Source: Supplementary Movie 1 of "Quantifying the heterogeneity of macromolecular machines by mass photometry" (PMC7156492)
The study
The authors test mass photometry, a label-free optical method that measures light scattered by single biomolecules, as a way to check the composition of purified protein complexes, and compare it with negative-stain electron microscopy.

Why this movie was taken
It illustrates the raw material of the method. There are no cells: the sample is purified respiratory complex I (NADH:ubiquinone oxidoreductase) from Escherichia coli, 12.5 nM in buffer over a clean microscope coverslip, with no dye or stain. It is one panel, in ratiometric contrast: each image is the ratio of two successive 5-frame sums minus 1, so static background is removed and grey means no change. The grey bar runs from −0.01 (black) to 0.01 (white). The field is 10.8 µm wide and 2.9 µm high. Raw frames were saved at 200 Hz (5 ms apart); the movie covers the first 5 s and plays at 10 Hz. The number at lower left appears to be the frame number (6 to 1000).

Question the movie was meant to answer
What signals do single protein complexes give at the glass surface, and how do they change over time?

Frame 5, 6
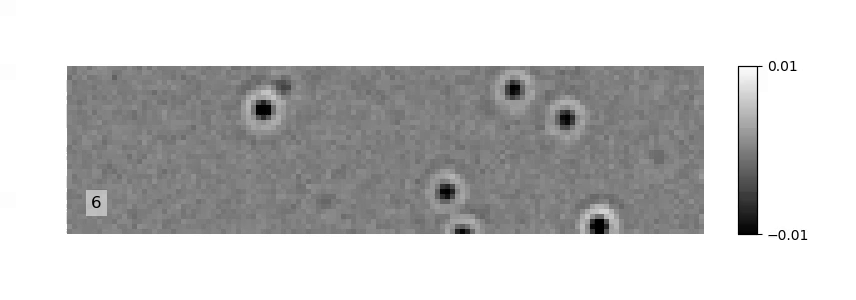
The molecules here are single copies of E. coli respiratory complex I, diffusing in buffer and sticking to bare glass. In the bacterium, this L-shaped assembly of 13 subunits, roughly 550 kDa, sits in the inner membrane. Its peripheral arm passes electrons from NADH through flavin and iron-sulfur clusters to ubiquinone, and its membrane arm uses the energy to pump protons. Away from the membrane, its hydrophobic arm probably needs bound detergent or lipid to stay soluble. The experiment probes not catalysis but integrity: scattering contrast scales with mass, so it can test whether complexes arrive whole, broken or clustered.

Already, complexes are binding: six strong dark spots, two cut off by the field edge, each mark a net gain of scattering material between successive 25 ms windows. Their pale rings are optical interference, not protein structure. No pale-centred spot, the sign of a departure, is evident. The weak dark spots, one beside a strong one and another alone near the right edge, could be lighter subcomplexes, free subunits or detergent micelles, or complexes whose landing only partly overlaps the comparison. One frame cannot separate these, and the strongest spots reach the display limit, so their masses cannot be ranked by eye.

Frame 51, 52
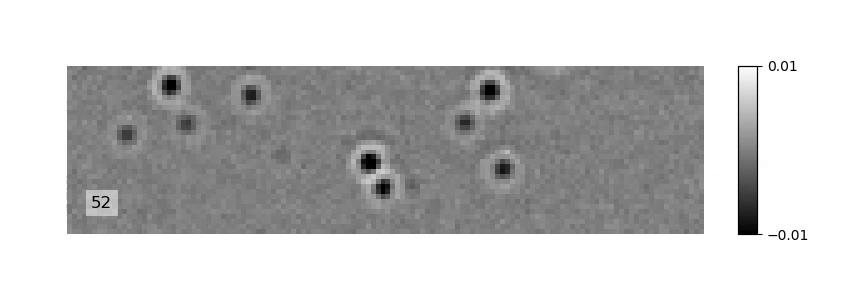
Complex I keeps landing on the glass and apparently staying there. In the 230 ms since the last note, every earlier spot has faded back to grey and none turned pale-centred, as expected if each complex sticks and becomes static background. A bright crescent at the lower edge at clock 24 to 32 encloses a dark centre at the very border, so it is probably the ring of a landing just outside the field, not a departure.

Arrivals are irregular: about three clear landings at clock 30, nine now, at new places, as expected for molecules diffusing in independently.

Around clock 38 to 44, one weak spot near the left darkened in place while its neighbour faded without ever darkening fully. So timing can make a spot weak, because contrast probably rises as a landing fills the later window, then falls as it enters the earlier one; but the neighbour may really be lighter. The three weaker spots now may be such partial landings or lighter fragments.

The touching pair at centre lies about 0.5 µm apart, far beyond the tens of nanometres a complex spans, so these are separate landings, not a dimer.

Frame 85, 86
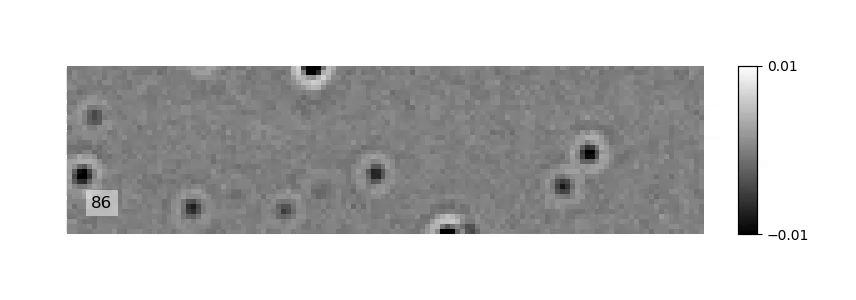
Complex I is still landing independently, and tracking individual sites now supports the timing explanation: a faint spot is often a complex caught early or late in the comparison. The barely visible spot beside the central pair at clock 52 was near the display limit by 58 and almost gone by 62. That matches one step-like binding event passing through two 25 ms windows, with the molecule then probably staying attached.

Four weak spots darkened in place during this interval, so weakness alone does not identify fragments. Lighter species remain possible.

One site near mid-field shows two steps in turn: a particle that peaks near clock 71 at only about two fifths of a typical complex's contrast, then a full-strength one at 82. No pale phase separates them, so the first did not leave. A light particle and then a complex probably landed within one optical blur, a few tens of nanometres apart.

Clear landings dropped to about three at 80 and rose to about nine now, the scatter expected of random arrivals. The pale patch at the upper edge may be the ring of a landing just outside the field, so it does not establish a departure.

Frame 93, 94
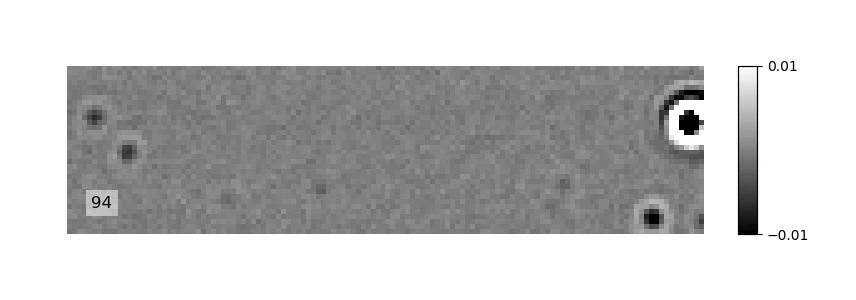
An object that scatters far more than its neighbours has arrived near the right edge, probably an aggregate of complex I or a large lipid or detergent particle. Absent at clock 86, it is dark-centred by 90, and its rings broaden and clip by 94, as expected while an arrival fills the later window. Its centre stays put from 90 to 94 and the uneven outer ring keeps the same side, so nothing suggests that it is moving. Its peak is clipped, but the unclipped parts put it at several times a typical complex.

Timing alone no longer explains every weak spot. The upper-left landing went from faint to display-limited to faint at 86, 90 and 94, so 90 caught it near its peak. Two weak spots left of centre followed the same course yet stayed pale at 90, so these are probably lighter species, such as subcomplexes or micelles.

The right-hand pair has faded almost completely with no pale-centred departure, consistent with retention. Only about four clear arrivals remain, including a new lower-right one, still within random scatter.

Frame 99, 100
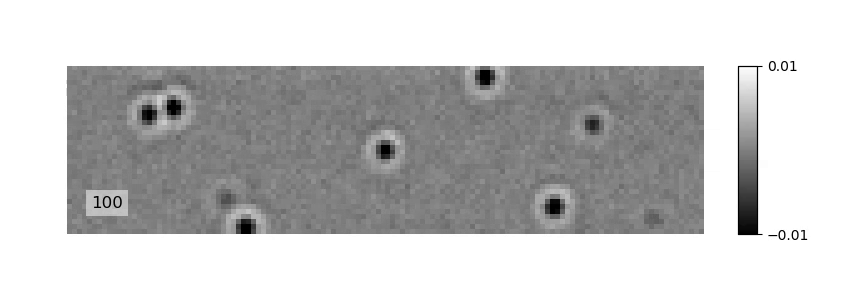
The very large particle has now shown the same brief signal as a single complex, so it probably landed in one step and stayed put. It shrinks steadily at one site from clock 96 to 98 and is gone by 100, with no pale centre. Release would reverse its contrast and continued shifting would leave a residue.

Complex I meanwhile lands at seven new sites within 30 ms, six now at the display limit and one still rising. In the upper-left pair, one member is visible by 96 and its neighbour only by 98, about 0.4 µm away. This supports two independent landings rather than a dimer.

The weak lower-left spot, faint at 94, darkens until 98 and fades at 100 without reaching full contrast, again favouring a lighter species. It lies about 0.15 µm from the nearest weak spot seen at 90, and that site never turned pale, so this is probably a separate light particle rather than the first one rebinding.

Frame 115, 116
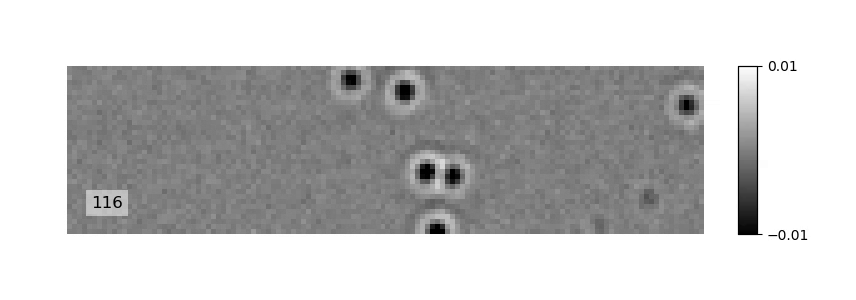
Complex I has replaced one whole set of signals with another. None of the seven landings from clock 100 still shows, and six strong ones sit at new sites. That is expected, because 80 ms exceeds the roughly 50 ms that one landing spends crossing both windows. The fading sites leave no pale centres, so the complexes probably remain bound. A pale patch in the lower-left corner at 108 to 110 is cut off by the field edge and proves no departure.

Two particles in the left half give the clearest evidence yet for lighter species. Absent at 102, they stay weak at 106 and 108, fade by 110 and are gone by 114, so this covers their peak. E. coli complex I is known from other work to split into subcomplexes, making fragments plausible, but detergent or lipid particles remain possible. The two weak spots now at lower right are still too early to judge.

The left half, now without clear arrivals, probably reflects chance rather than depletion.

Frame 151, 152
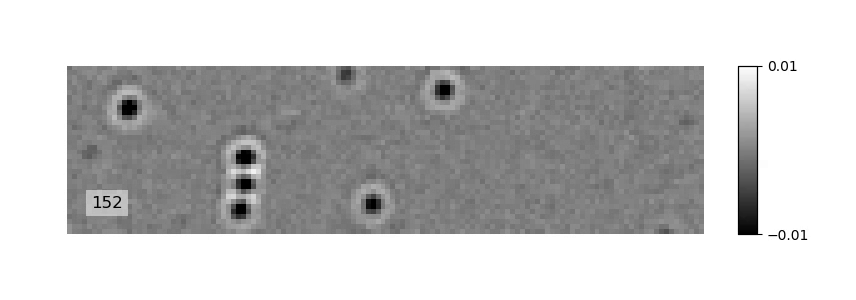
Complex I passes through a lull and then resumes landing, as independent arrivals should. Strong spots number four at clock 122, none at 128 and six now. Because the supply recovers and the left half, empty at 116, receives complexes again, neither depletion nor a saturated surface explains the gap.

Of the two weak spots unresolved at 116, one reaches the display limit by 122, so it was a landing caught early; the other vanishes and stays unidentified. Both current strong spots right of the column were likewise faint at 146.

The three complexes stacked in the left half all appear between 146 and 152, about 0.45 µm apart. That spacing far exceeds a complex's size, so they are probably chance neighbours, though their alignment makes a loosely linked, extended aggregate hard to exclude.

A faint pale spot beside a faint dark one near the right edge at 128 might be a bound molecule shifting slightly. Another pale patch, at the lower edge at 134, is cut off and ambiguous. Most complexes still appear to stay bound.

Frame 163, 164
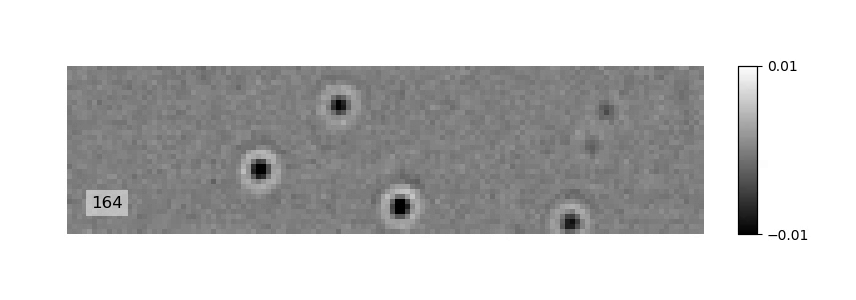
The three stacked particles in the left half are now resolved in time. The lower two rise and fade together with equal contrast, so they landed within about 5 ms of each other and timing cannot separate them. The upper one came roughly 10 ms later and persists as a trace until 160. That lag makes one linked, extended aggregate less likely, though not excluded for the lower two.

The upper particle rises and falls as one clean step at a fixed position, yet its unclipped signal projects to about twice the contrast of a typical complex. It is therefore probably a dimer or small cluster that arrived whole; two complexes landing almost simultaneously within the optical blur remain possible.

About 0.4 µm away, another complex appears at 160 and reaches the display limit by 162. The older site never turns pale, so this is probably a new landing rather than the bound particle moving.

One complex in the right half shows nearly the whole binding signal, faint at 154, strongest near 158 and faint again at 162. In contrast, the weak particles at far left and lower right rise and fade without reaching comparable contrast, again suggesting lighter species. The two faint ones now at right are too recent to classify.

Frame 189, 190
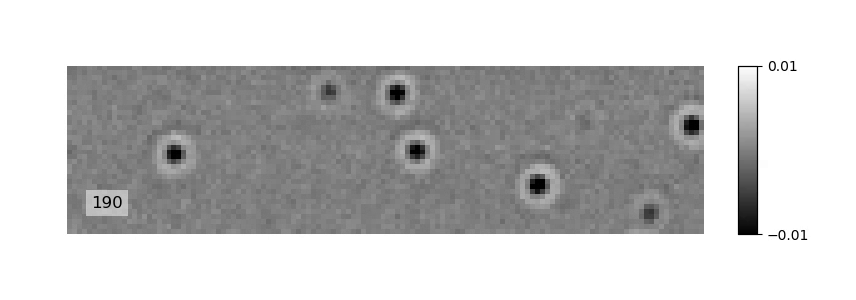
Complex I keeps landing at independent sites: none of the particles from clock 164 remains visible, and five strong new arrivals show at 190. The complex at lower right shows nearly the whole binding signal, moderate at 174, display-limited at 178, a trace at 182, then gone without a pale centre.

Near mid-field, a particle already strong at 178 follows one clean step but reaches about twice a typical complex's contrast, which explains its extra-bright ring at 182 and suggests a dimer or small cluster. A weaker spot about 0.3 µm away is probably a lighter neighbour. A typical complex then lands about 0.45 µm away, roughly 18 ms after the strong one, and is fading by 186 when the first has vanished. This lag points to separate landings.

Both faint particles unresolved at 164 disappear by 174 without darkening, and another at left rises and is gone between 168 and 182, staying weak at 178. These are probably lighter fragments or micelles.

At 176 to 180, a faint pale-dark pair straddles the upper-right site where a complex landed around 168. It fits that bound molecule shifting or reorienting by roughly 20 nm, about its own size, so retention need not mean complete immobility.

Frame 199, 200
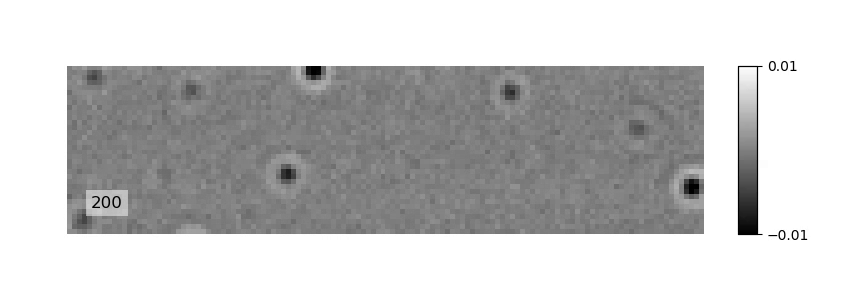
Complex I has again replaced one set of landings with another. All five strong arrivals from clock 190 are gone by 198 without leaving pale centres, as expected if each complex binds in one step and stays. The new complex right of mid-field gives an almost complete record: absent at 190, weak at 192, display-limited at 194, still strong at 198 and a trace now. That matches the roughly 50 ms a step-like landing should spend crossing both windows.

Two particles in the left half offer a better test of mass. Both rise through 194, are stronger at 198 and weaken by 200, yet the upper one stays pale while the lower one reaches the display limit. Because their timing nearly matches, the upper one is probably lighter: a subcomplex, or a detergent or lipid particle.

The upper-right landing is still darkening, and the faint one at top left is too recent to classify. The pale patch cut off at the lower edge proves no departure.

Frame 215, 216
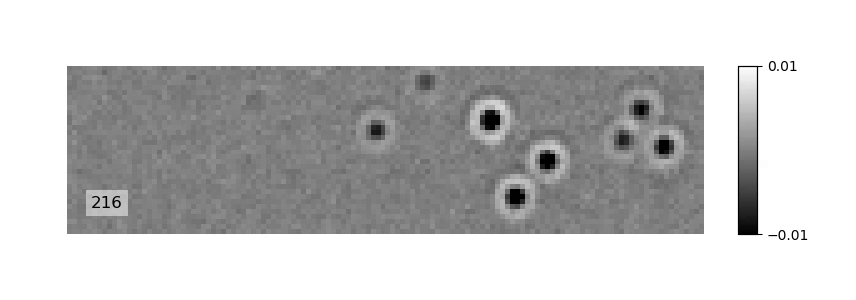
Complex I lands in two bursts, the first mainly in the left half and the second almost entirely in the right. One complex just left of mid-field gives a full binding signal: a trace at 202, display-limited by 206, fading at 210 and gone by 214. Two neighbours further left also vanish by 216. None leaves a pale centre, supporting retention, and the empty left half probably reflects chance.

The right-hand trio appears one by one, at about 208, 210 and 214, and the first is already fading while the third strengthens. This staggered order, with spacings of roughly 0.6 to 0.7 µm, favours three separate landings over one broken cluster. Of the three particles beside them, one leads and the other two appear together at 214. Two of these three already scatter more than a typical complex at its peak, so they may be small clusters or complexes carrying extra detergent or lipid.

A very weak particle at upper left of centre, seen from 210 to 214, nearly disappears without darkening, so it is probably a light fragment or micelle. The upper-right landing that was still darkening at 200 is fading by 202, having reached only about a third of typical contrast, so it too is probably light.

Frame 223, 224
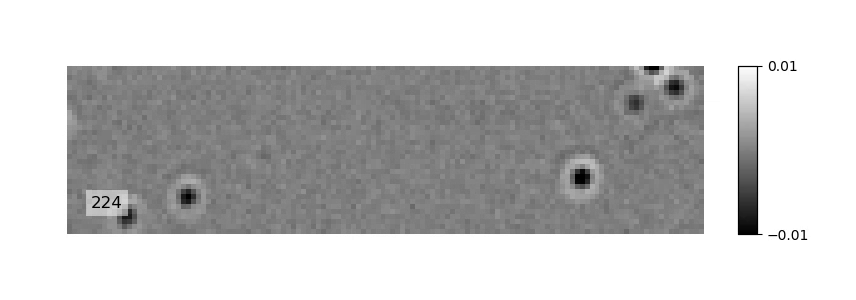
Complex I has again exchanged one set of landings for another, and the right-hand trio now shows the clearest ordered sequence. Its members fade in the order they arrived, gone by 218, 220 and 222, which is what separate landings passing through a fixed comparison window should do. None leaves a pale centre, so all three probably stay bound. Landings also resume in the left half, supporting chance rather than depletion there.

A new particle appears at 222, about 0.15 µm from where one trio member had already faded. Had that bound molecule moved, its old site should turn pale; it does not, so this is probably another complex landing close by.

The pair near the upper-right corner both appear by 218, so timing cannot separate them, though their 0.5 µm spacing still far exceeds one complex.

The weak particle near the upper edge stays pale through 218 and is gone by 222, while its neighbour reaches the display limit. It is probably a lighter subcomplex or micelle.

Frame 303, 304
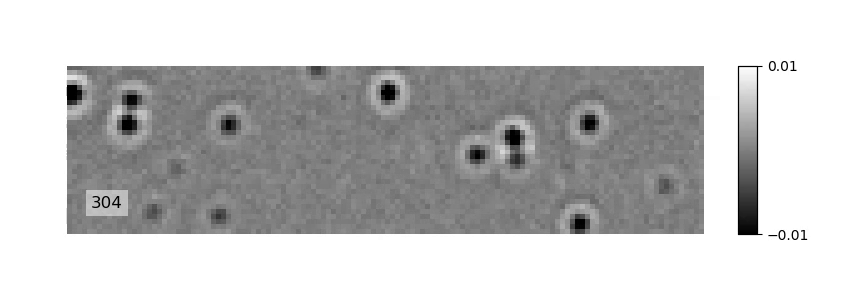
Complex I swings from near-silence to the densest set of landings noted so far, but its average has hardly changed: about 100 landings per second over this 0.4 s, against about 120 before. So 1.5 s of binding has not visibly used up the supply or saturated the glass. About seven particles show at clock 250, only two clear ones at 290, one cut off by the field edge, and now nine strong plus six weaker, a spread that random arrivals can produce.

The six weaker particles could be lighter fragments or complexes caught mid-landing. The close neighbours now, about 0.4 µm apart, are too far apart to be dimers, and the left-hand two first appear about 10 ms apart, as separate landings should.

The broadest particle, left of mid-field at 250, outlasts one step, showing from 246 to 258, so two complexes probably landed there in succession within the optical blur. Another, near mid-field around 270, makes one clean step to about twice typical contrast and is more likely a dimer or small cluster.

No site turns pale-centred. At 232 to 238 a faint pale-dark pair appears where a strong particle landed at clock 12, which fits that bound particle shifting by roughly 10 nm.

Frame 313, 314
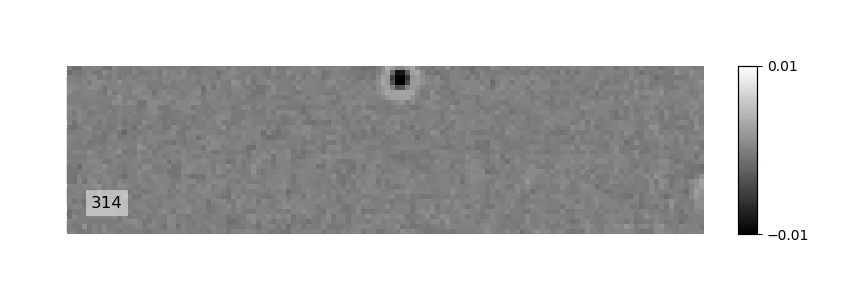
Complex I falls from the densest set of landings to a single clear one in 50 ms, because arrivals pause while the bound molecules, probably still attached, become static background. Every other site from clock 304 has faded without a pale centre, as expected for retention. The lone complex at the upper edge first shows at 310 and is display-limited by 312. Random arrivals can probably produce such a lull, though an uneven supply remains possible.

Four of the six weak particles at 304 reach the display limit by 306 to 310, so these were complexes caught early, not fragments. One at lower left vanishes by 306, and another is cut off by the field edge; both stay unclassified.

In the right-hand group, the upper complex fades first and the left one lasts longest, supporting separate landings. A fourth particle beside them, faint at 306, moderate at 310 and faint at 312, may be a lighter subcomplex or micelle, though its peak could have been missed. The pale patch cut off at the right edge proves no departure.

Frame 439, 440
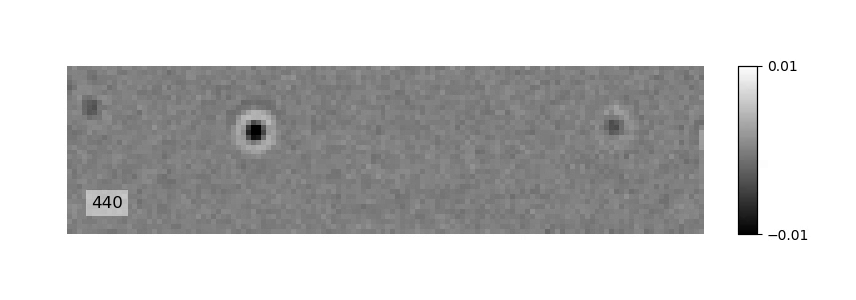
Complex I keeps binding at new sites at about 95 landings per second, close to the earlier rate, although the quiet moments look like thinning. About eight particles show at clock 334, ten at 356 and seven strong ones at 378, but only two or three at 398 and a single moderate one at 418. Four full-strength landings are present again by 426, so 418 was a brief lull, not slowing from depletion or lack of free sites.

The upper-right particle at 378 and the left-of-centre one at 398 make single clean steps yet reach about twice the contrast of a typical complex. Both are therefore probably dimers or small clusters rather than staggered landings within one blur.

No site turns pale-centred. A pale-dark pair at 326 to 330, clearly above the noise, sits where a complex landed at clock 180 and fits that bound molecule shifting by roughly 25 nm, about its own size. A weaker pair of the same kind appears at 420 to 426. In other proteins on glass, such rolling or wobbling after landing is a recognised behaviour [PMC12875028].

Of the two weak particles now, the left one is a full landing fading; the right one peaked near 438 at about a third of typical contrast and is probably lighter.

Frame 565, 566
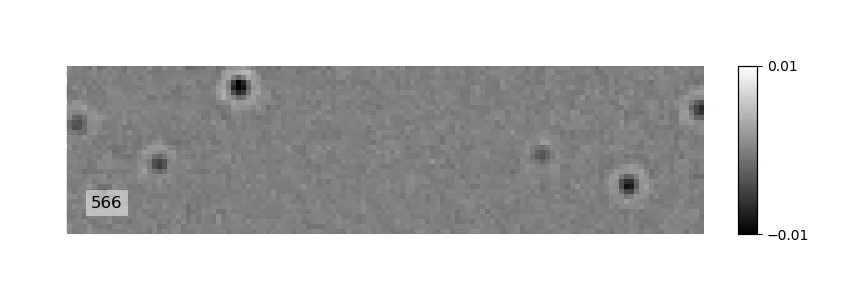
Complex I is landing at about 120 per second over this stretch, as fast as at the start, so the first 2.8 s give no evidence of slowing. The particles at clock 440 have gone; six stronger ones show at 482 and about as many, several only moderate, at 502. A single weak particle at 546 and six particles now are the extremes of random arrival.

Close pairs appear in the left half at 482, 502 and 524, each at a new site and about 0.5 to 0.6 µm apart, far too wide for dimers. The 482 pair landed within about 5 ms and the 502 pair about 20 ms apart, as chance neighbours might. The 524 pair also landed almost together, but its members differ: one reaches about twice the other's contrast, so a probable dimer or cluster landed beside a single complex.

The heaviest particles, near clocks 474 and 539, reach roughly two and a half to three times typical contrast in one step. About a third of arrivals are light, peaking near two fifths of it.

No site turns pale-centred. Of the weak particles now, the right-hand one is the tail of a full landing, the one at the left edge stayed pale through its peak and is probably lighter, and the third has only just appeared.

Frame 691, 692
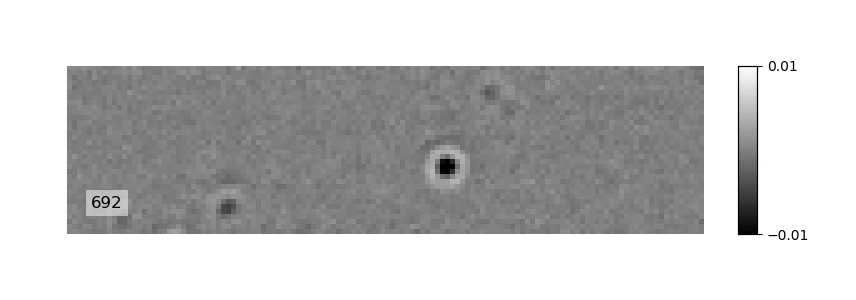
Complex I is still binding about 3.5 s in, at roughly 90 landings per second, a little below the average so far but within chance. Few strong landings happen to show at clock 586, 608, 630, 650, 670 and now, yet at 686 five are present at once, so the sparse looks exaggerate the thinning.

If slowing were real, local depletion would explain it better than crowding. At roughly 100 landings per second, a few hundred bound complexes, each perhaps 30 nm across, would cover only about 1% of this glass, though a shortage of especially sticky sites is not excluded. A surface that keeps capturing molecules thins the solution beside it faster than diffusion refills it.

The 686 burst includes a diagonal trio in the right half, spaced about 0.4 to 0.5 µm. Its lower member landed some 20 ms before the other two, which arrived almost together; this favours separate landings over one extended particle. The faint upper pair now is the tail of those two, so they are not light species. At 650 all five arrivals fall in the left half, about 0.9 µm or more apart, so they are probably independent.

The pale patches at the lower edge at 630 and now are cut off and prove no departure; no site within the field turns pale-centred.

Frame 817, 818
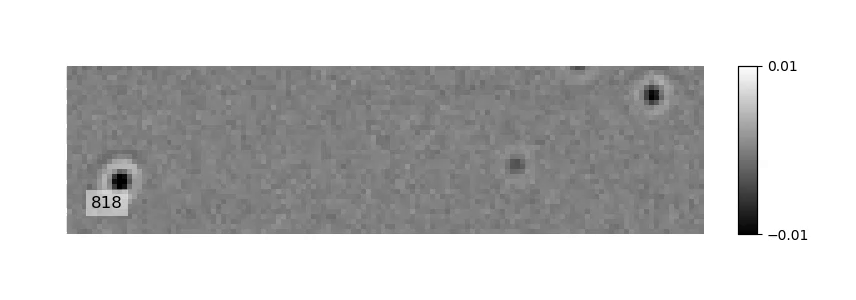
Complex I binding rebounds almost 4 s into the recording to about 105 landings per second, so a lasting slowdown loses support. Strong landings number about three at clock 714, seven at 734, none at 754, seven at 776 and two at both 798 and now. Local depletion should lower arrivals gradually and cannot by itself produce such recoveries, so most of this swing is probably chance.

The close pairs at 714 and 776 lie only about 0.3 µm apart, near the limit of optical separation yet still roughly ten times a complex's size, so they are probably neighbouring landings, not dimers. The 714 pair landed within about 5 ms, but one member reaches only about 60% of the other's contrast, so a lighter particle probably landed beside a complex. The 776 pair arrived roughly 10 ms apart, both at full contrast.

Heavy arrivals are common here, about one in eight, and two, near clocks 697 and 725, reach nearly three times typical contrast in a single step: probably small clusters.

No site turns pale-centred. A pale-dark pair at 716 to 722, close to where a complex landed around 578, fits a bound molecule shifting by roughly 20 nm. The pale arcs at the lower edge are cut off and prove no departure. The weak particle now is the tail of a full landing.

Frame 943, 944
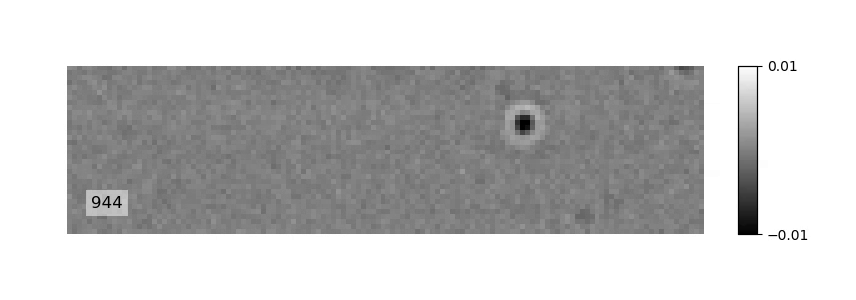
Complex I is still binding after 4.7 s, but this is the sparsest stretch so far: about 65 landings per second, against about 105 just before. About three strong landings show at clock 838, seven particles at 860, none clear within the field at 882, three each at 902 and 922, and one now. Arrivals recover after each gap, so binding has not stopped, but the drop exceeds ordinary scatter and fits a modest decline, perhaps from local depletion.

The two broad particles at 860 each make one step. The right-edge one reaches nearly three times typical contrast, so it is probably a small cluster; the upper-edge one about one and a half times. Of the moderate particles at 860, two go on to the display limit, while one peaks at about a third of typical contrast and is probably lighter. At 902 a particle beside the right-edge site, about 0.2 µm away, gives a full landing signal with no pale partner, so it is a new arrival. The pair at 902, about 0.35 µm apart, is too wide for a dimer.

A pale-dark pair at 846 to 852 sits where a strong particle landed around 246 and fits a shift of roughly 13 nm. No site turns pale-centred. The dark arc at the lower edge around 912 to 918 is probably the outer ring of a very heavy particle outside the field.

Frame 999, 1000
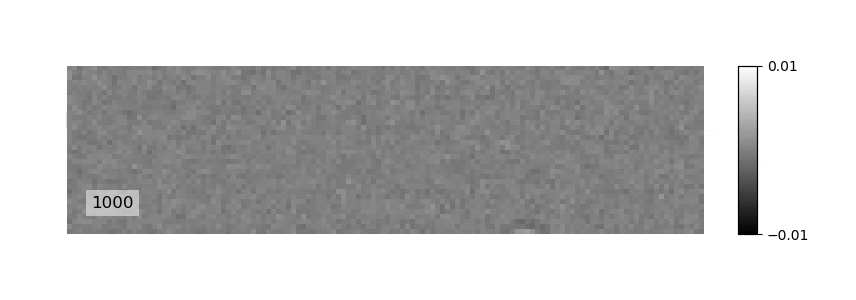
Complex I keeps landing to the end of the 5 s, then pauses: about five particles show at 954, eight at 962 (four strong), fewer strong ones at 972 to 990, and no clear landing now. This nearly blank image means little is changing, not that the glass is bare; complexes that landed earlier probably remain attached but cancel out as static background. The final 0.28 s runs at about 105 landings per second, back near the usual rate. Even so, the last second holds only about 80 landings against about 125 in the first, so a modest decline beneath the random bursts is likely.

Four particles cluster at lower right at 962. The closest two lie about 0.4 µm apart and landed nearly 20 ms apart, so they are probably separate landings, not a dimer.

The lower-right site that is weak at both 944 and 954 is one ordinary complex caught at the start and end of its signal: it reaches the display limit at 948 to 950. It shows the full 50 ms course of a single step.

The bright crescent cut off at the right edge at 988 to 994 encloses a darker centre at the border, so it is probably the ring of a heavy landing beyond the field. The fainter patch now at the lower edge is too cut off to read. No site within the field turned pale-centred, so retention remains the best-supported behaviour.

